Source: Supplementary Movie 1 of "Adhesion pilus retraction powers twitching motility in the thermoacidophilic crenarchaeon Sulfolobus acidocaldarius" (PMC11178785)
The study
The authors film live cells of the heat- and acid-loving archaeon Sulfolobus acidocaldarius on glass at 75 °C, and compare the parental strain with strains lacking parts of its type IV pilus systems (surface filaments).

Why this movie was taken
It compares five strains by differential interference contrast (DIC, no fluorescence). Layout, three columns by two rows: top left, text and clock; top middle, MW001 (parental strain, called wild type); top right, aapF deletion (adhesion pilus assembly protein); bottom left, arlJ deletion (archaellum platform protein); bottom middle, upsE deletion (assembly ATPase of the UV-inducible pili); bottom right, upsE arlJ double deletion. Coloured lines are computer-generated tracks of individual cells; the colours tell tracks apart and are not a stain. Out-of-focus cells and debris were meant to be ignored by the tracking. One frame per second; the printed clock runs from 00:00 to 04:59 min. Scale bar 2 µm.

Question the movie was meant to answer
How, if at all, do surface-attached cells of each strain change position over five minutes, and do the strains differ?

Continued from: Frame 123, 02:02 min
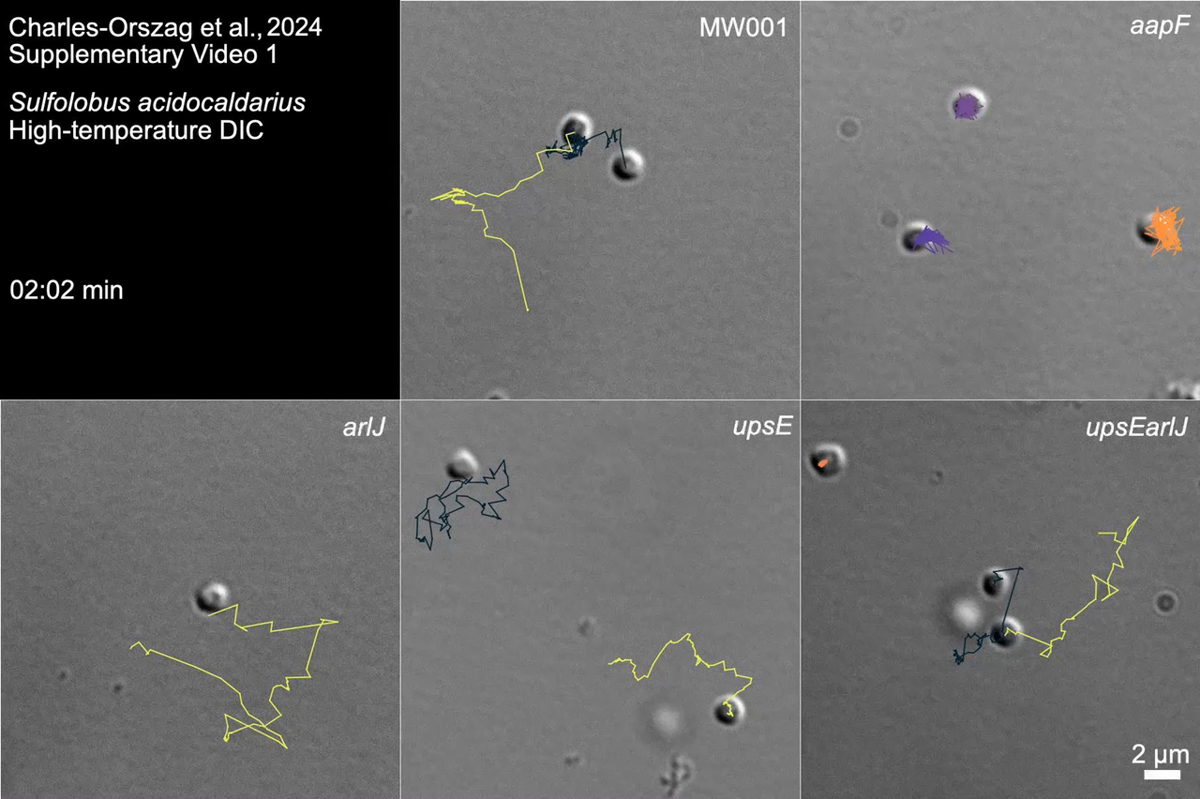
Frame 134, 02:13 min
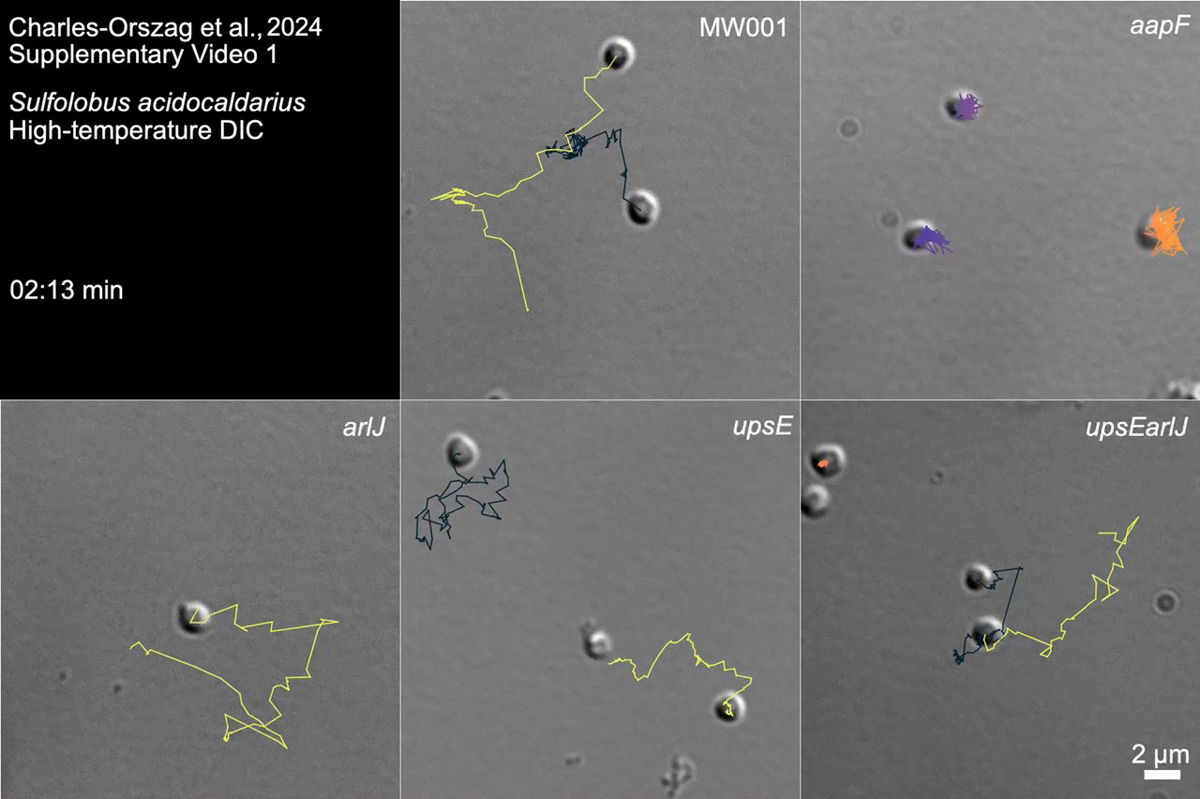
A cell drifting in the liquid touches down beside attached cells, and this trial contact needs neither archaellum nor Ups pili. In the double mutant, the blurred body travels about 10 µm away from the roaming pair, sharpens and slows beside the stationary cell by 02:08. Convection or diffusion probably brought it down; whether Aap pili hold it cannot yet be judged. It lands touching or nearly touching, then edges about half a micrometre away, so no close aggregate forms. The roaming pair shift only about 1 µm each.

A blurred *upsE* body likewise wanders and sharpens, perhaps settling, while the tracked *upsE* cells stay local.

The parental walker starts another run after about 02:06, covering nearly 5 µm in sharp turning steps, while its neighbour moves about 2.5 µm in roughly the opposite direction. Independent pilus pulling fits this divergence; shared flow does not.

The *arlJ* cell shifts within about 1.5 µm, and *aapF* cells still swing without net travel.

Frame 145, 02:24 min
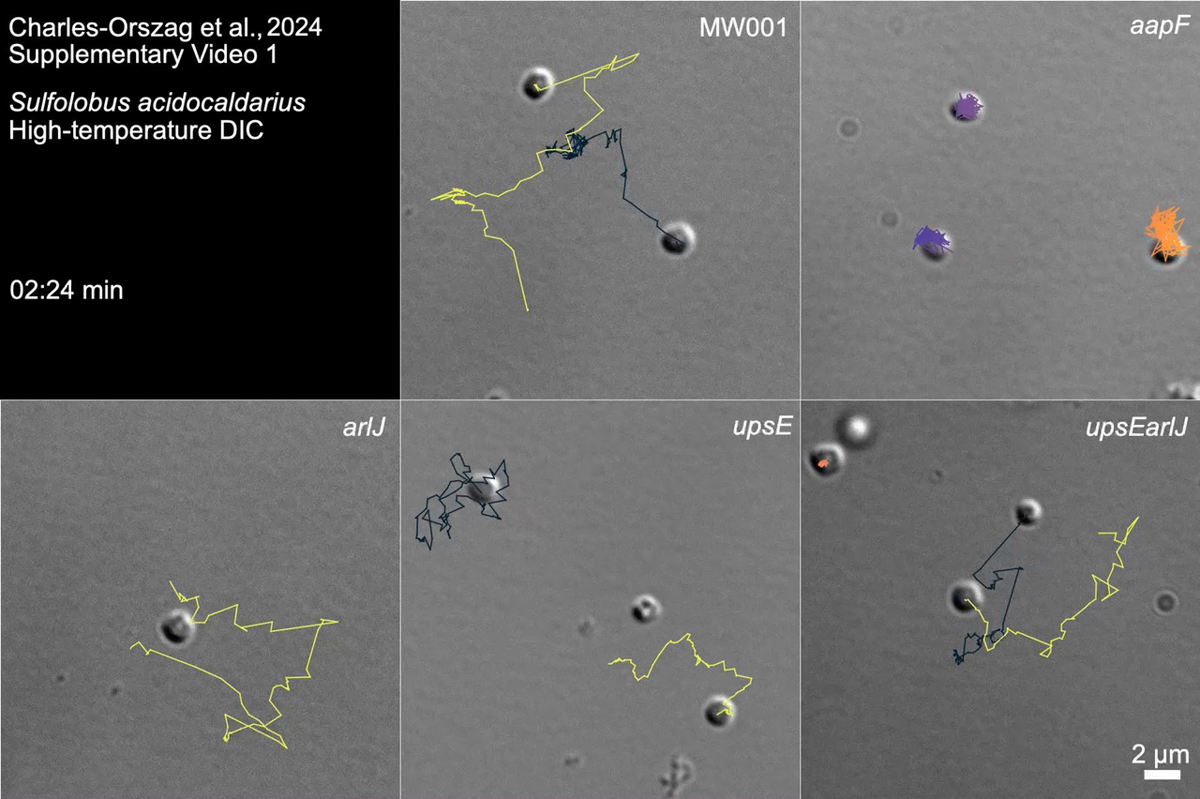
A parental cell makes the fastest surface move so far. The MW001 walker creeps over 1 µm, then between 02:17 and 02:18 jumps about 6 µm back across its recent heading, lands sharp and holds. A tensed pilus releasing could slingshot the cell this way, although a brief archaellum-driven hop also fits. Its neighbour steps about 3 µm away, then rests.

In the double mutant, one roaming cell advances over 4 µm, mostly between 02:17 and 02:20, while its partner moves about 2 µm on another heading. The pair separates with neither archaellum nor Ups pili, so Aap pulling remains likely.

The newcomer there blurs and sharpens while moving around the unmoving cell, so it is at best loosely tethered. The *upsE* body likewise lifts by 02:15, then sharpens elsewhere by 02:22, suggesting reversible, trial contacts before firm adhesion.

One *upsE* cell moves about 2 µm and softens; the *arlJ* cell goes out and back about 2 µm; *aapF* cells stay local.

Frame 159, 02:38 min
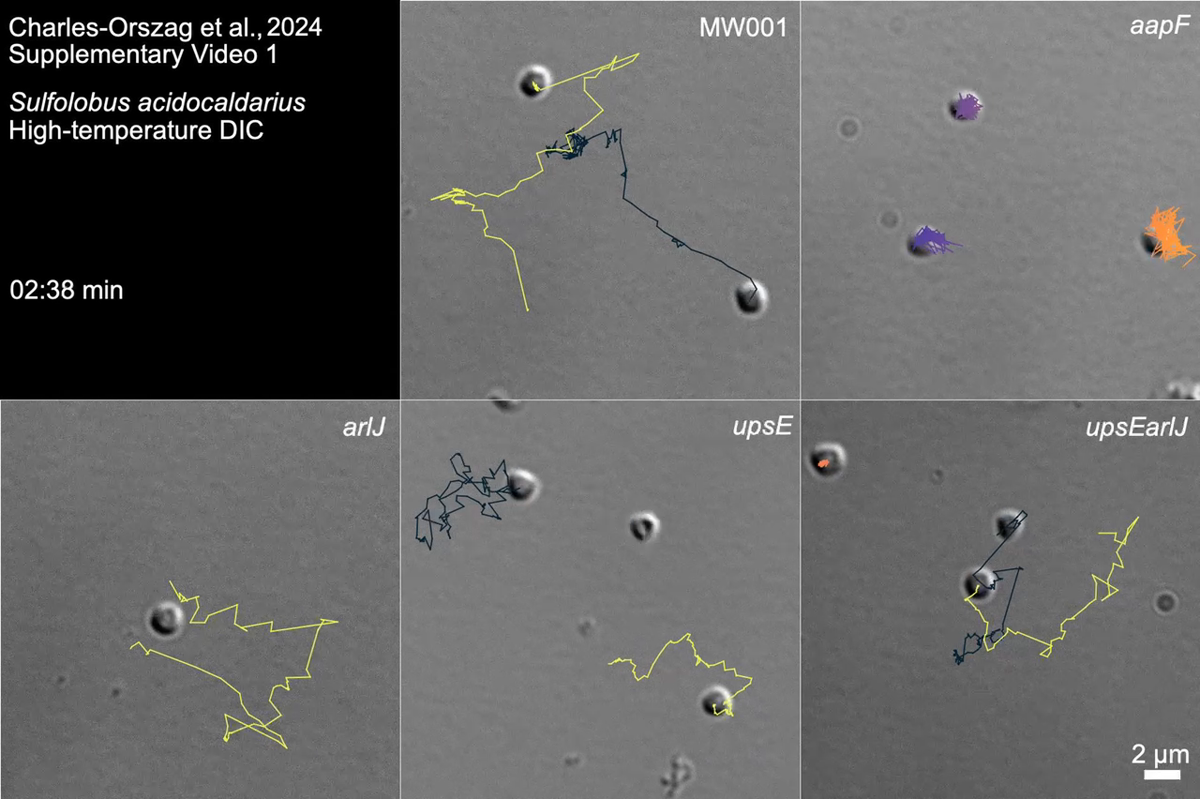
The second parental cell, long confined to a small patch, now makes the steadiest run in this field. After holding until about 02:28, it continues along its earlier heading for roughly 5 µm at about half a micrometre per second, then turns sharply by 02:38, in focus throughout. Repeated pilus pulls from one side, then another, would fit. The former walker grips after its jump.

In the double mutant, the newcomer leaves view by 02:31 while its neighbour stays fixed, so its contact never became firm adhesion. The two roamers close their gap from about 6 to 4 µm. One moves back and forth along its last path and softens, more like a partly lifted, tethered cell than directed crawling; a link between them cannot be judged.

An untracked *upsE* body lifts, travels over 4 µm and resharpens, while a tracked cell regains relief and advances nearly 2 µm.

Two *aapF* cells swing beyond their patches and return, consistent with tethers. The *arlJ* cell barely shifts.

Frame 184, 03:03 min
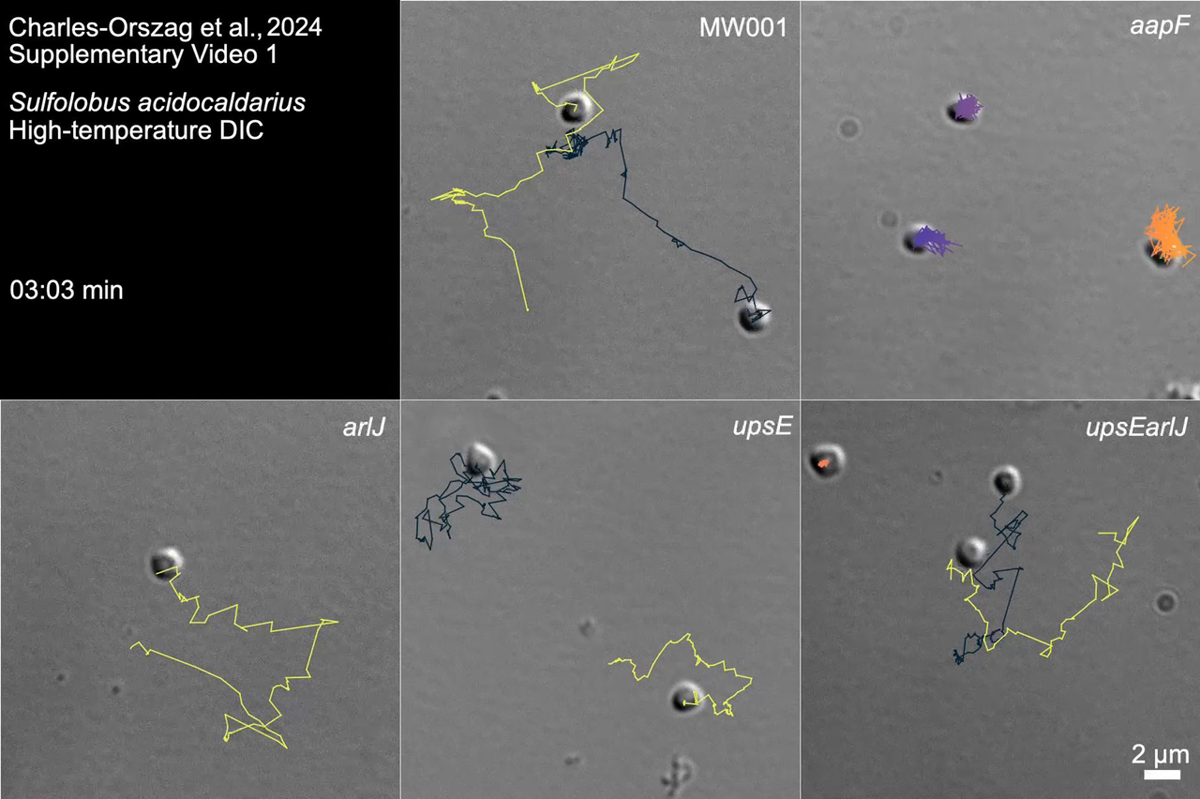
Settling on the glass is reversible: the untracked *upsE* body, sharp at 02:38, lifts, wanders by several micrometres, blurs heavily by 02:55 and is gone by 02:59. It probably returned to the liquid, so its trial contacts did not lead to firm adhesion here.

The double-mutant pair, with only Aap pili expected, comes to about 3 µm apart around 02:46, then separates to just over 4 µm. The upper roamer regains sharp relief and advances nearly 3 µm in short steps, again like Aap-driven crawling. Its partner shifts about 2 µm the same general way but softens near 02:59. Their fixed neighbour argues against drift.

The parental walker's grip, held for over 30 seconds, ends with a move of nearly 3 µm; the other parental cell backs up, advances, then holds. The *arlJ* cell advances about 3 µm by 02:50, retreats partway, then recovers. One *upsE* cell jumps about 2 µm between 02:46 and 02:50.

The *aapF* cells still swing without net travel.

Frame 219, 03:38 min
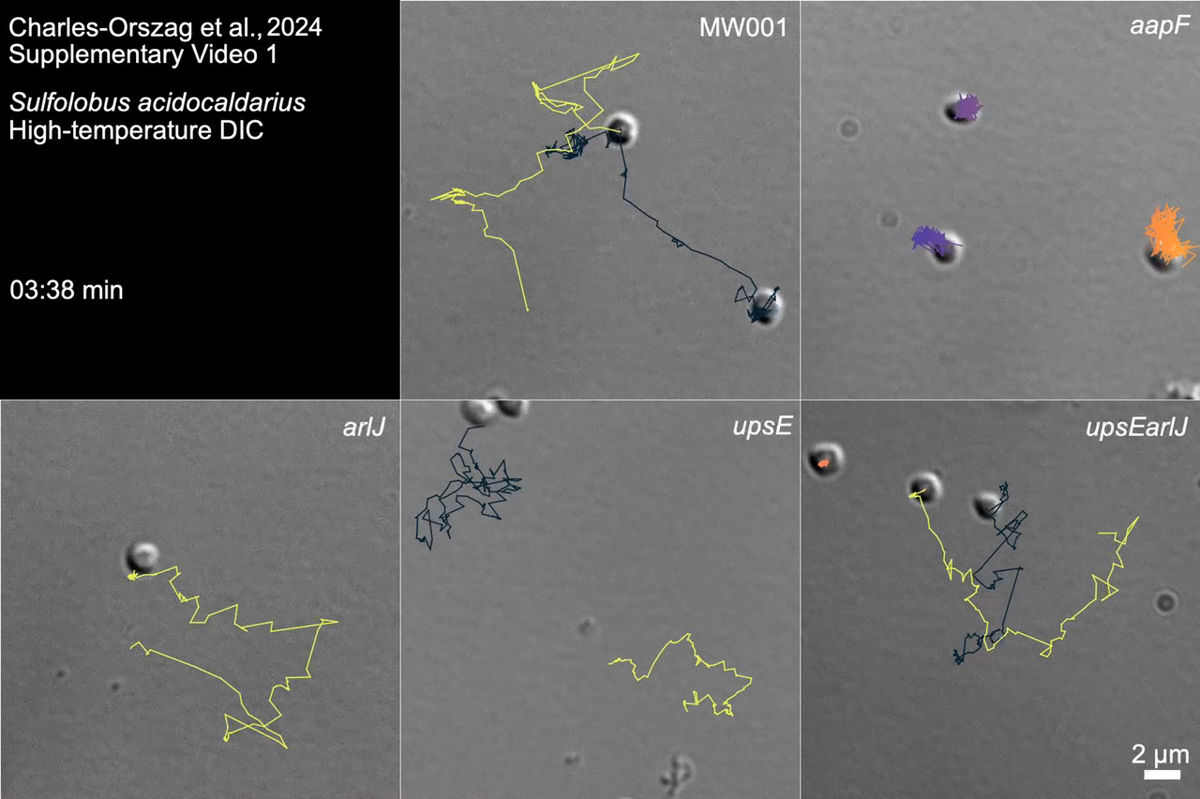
A tracked *upsE* cell loses its hold on the glass for the first time. Sharp and nearly still at 03:09, it is a blurred body more than 2 µm away by 03:15 and fades from focus by 03:20. Its attachments probably failed, so even a cell that has walked for minutes is held reversibly. A blurred body appears at the nearby field edge by 03:23 and regains relief by 03:34; it may be the same cell touching down again, but the gap in view leaves this open. The other *upsE* cell moves about 2 µm from 03:32 and ends beside a body at the opposite field edge; chance contact is as likely as pairing.

With only Aap pili expected, the lower double-mutant roamer covers over 4 µm, fastest around 03:09–03:15, staying sharp, then grips. The upper roamer softens, shifts about 2 µm and regains some relief, probably lifted but tethered.

The parental walker retreats about 2 µm to within about half a micrometre of its last long rest, holds, then runs about 5 µm the opposite way after 03:26, as if opposing pili took over. The *arlJ* cell shifts under 2 µm and holds, ignoring a blurred body nearby.

One *aapF* cell flips between two ends of its patch, consistent with a tether anchored between them.

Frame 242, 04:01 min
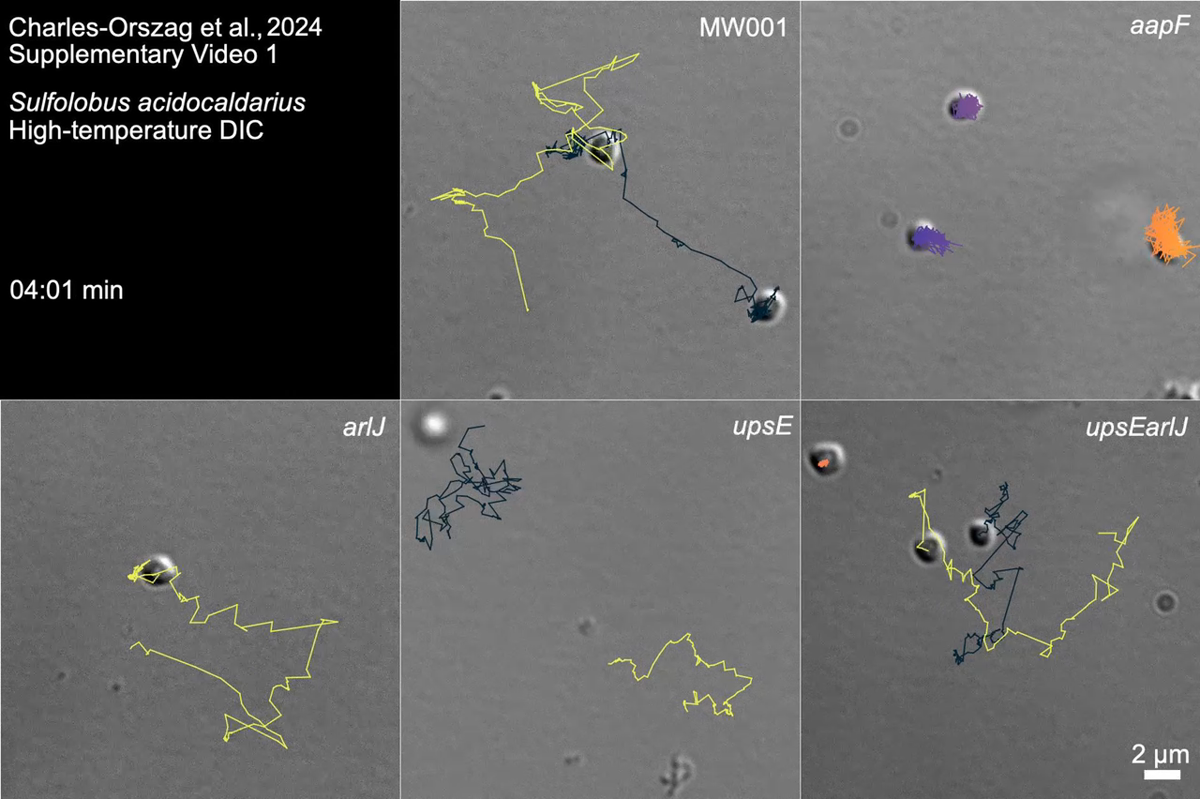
The parental walker repeats its sudden jumps instead of only running. It moves about 2 µm by 03:46, then within one second shifts nearly 3 µm to one side, lands sharp and holds for about 10 seconds before moving off nearly 2 µm. Release or recoil of a tensed pilus fits this sudden flight and firm landing; a brief archaellum-driven hop cannot be excluded. Its neighbour holds.

Grip on the glass is graded: with only Aap pili expected, the double-mutant roamer that had just gripped loosens again. It retreats after 03:38, loses relief by 03:46, swings nearly 4 µm from its rest site by 03:50, returns about 2 µm by 03:52, then edges out again and sharpens by 04:01, still over 3 µm from where it rested. Partial lift with some attachments still holding fits better than steady crawling. Its partner shifts about 1.5 µm while regaining relief, and the third cell stays fixed, arguing against drift. The *arlJ* cell sharpens and edges about 1 µm back along its route.

The *upsE* pair shifts together by about 1 µm, hinting at a link, but only one body remains by 03:50; it blurs and leaves focus, so any pairing was probably brief, though the field edge hides the outcome.

The *aapF* cells still swing locally, unmoved by a blurred body passing nearby.

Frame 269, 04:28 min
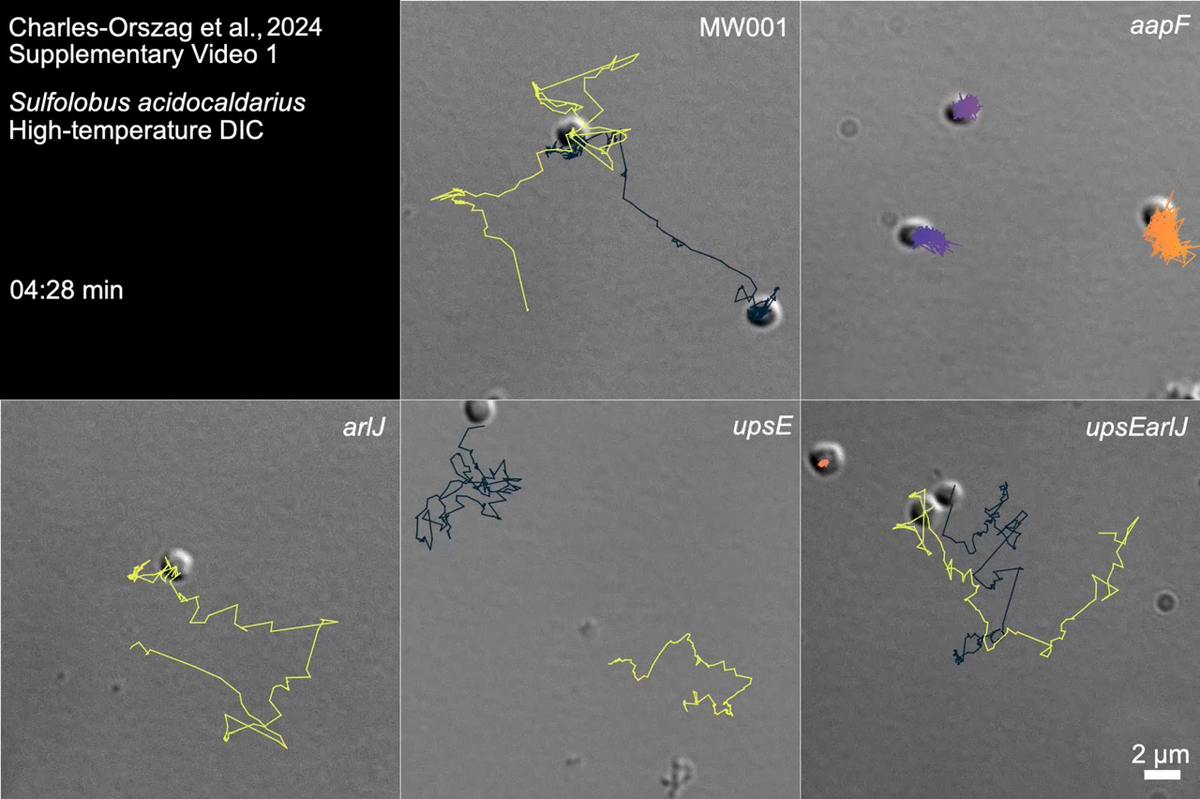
Two cells expected to build only Aap pili end up side by side, so bringing cells together here did not require Ups pili. The double-mutant roamers first separate to nearly 5 µm by 04:10. One then moves about 2 µm toward its partner by 04:14, softens near 04:19 as if partly lifted, and resharpens while continuing another 2 µm or so. The partner shifts about 1.5 µm to one side, grips, and turns back after 04:19. By 04:28 the bodies appear to touch. Separate crawling and chance fit this as well as a filament link, and the contact is too new to call aggregation.

The parental walker advances about 2 µm by 04:07, then jumps over 3 µm back within one second and grips. It lands within about 0.3 µm of the place where its jump at 03:47 ended, as if a filament still anchored near there recoiled; this return is harder to explain by swimming. Its neighbour holds. The *arlJ* cell shifts about 1 µm.

The *upsE* bodies at the field edge come and go: two are in view at 04:11, none at 04:24, and one in sharp relief at 04:28. Whether these are the same cells cannot be told.

Two *aapF* cells swing 1–2 µm and return, still without net travel.

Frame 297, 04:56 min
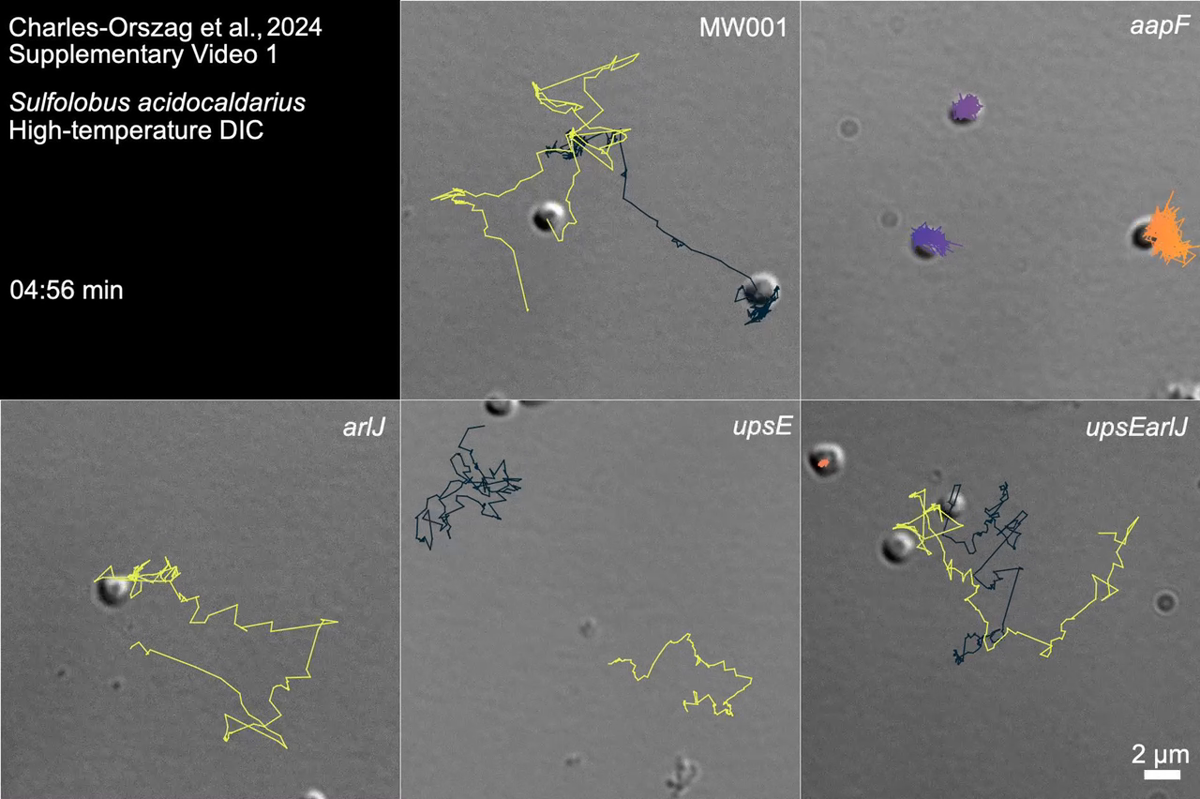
Contact between the two cells expected to build only Aap pili proves temporary. The double-mutant roamers stay touching or nearly so until about 04:47, turning around each other, then come apart to almost 4 µm by 04:56. Any filament link was therefore weak or absent, and chance encounter remains enough to explain the meeting.

After gripping until 04:37, the parental walker runs about 6 µm, sharp throughout, then doubles back by just over 1 µm, as expected if pilus pulls changed side. Its neighbour swings 1 µm out and back, and softens by 04:56, probably partly lifted. The *arlJ* cell covers about 3 µm by 04:33, retreats and goes out again.

Two *upsE* bodies are apart by more than 3 µm at 04:41; the softer, partly lifted one then moves in beside the sharp one by 04:43–04:47. This looks like a fresh encounter rather than a lasting bond, and without UpsE it needs no Ups pili.

The *aapF* cells still swing within their patches. Over nearly five minutes, net travel occurred in all four strains with AapF, without needing archaella or Ups pili. This points to Aap pili as the motor, though cells are few and retraction is unseen.

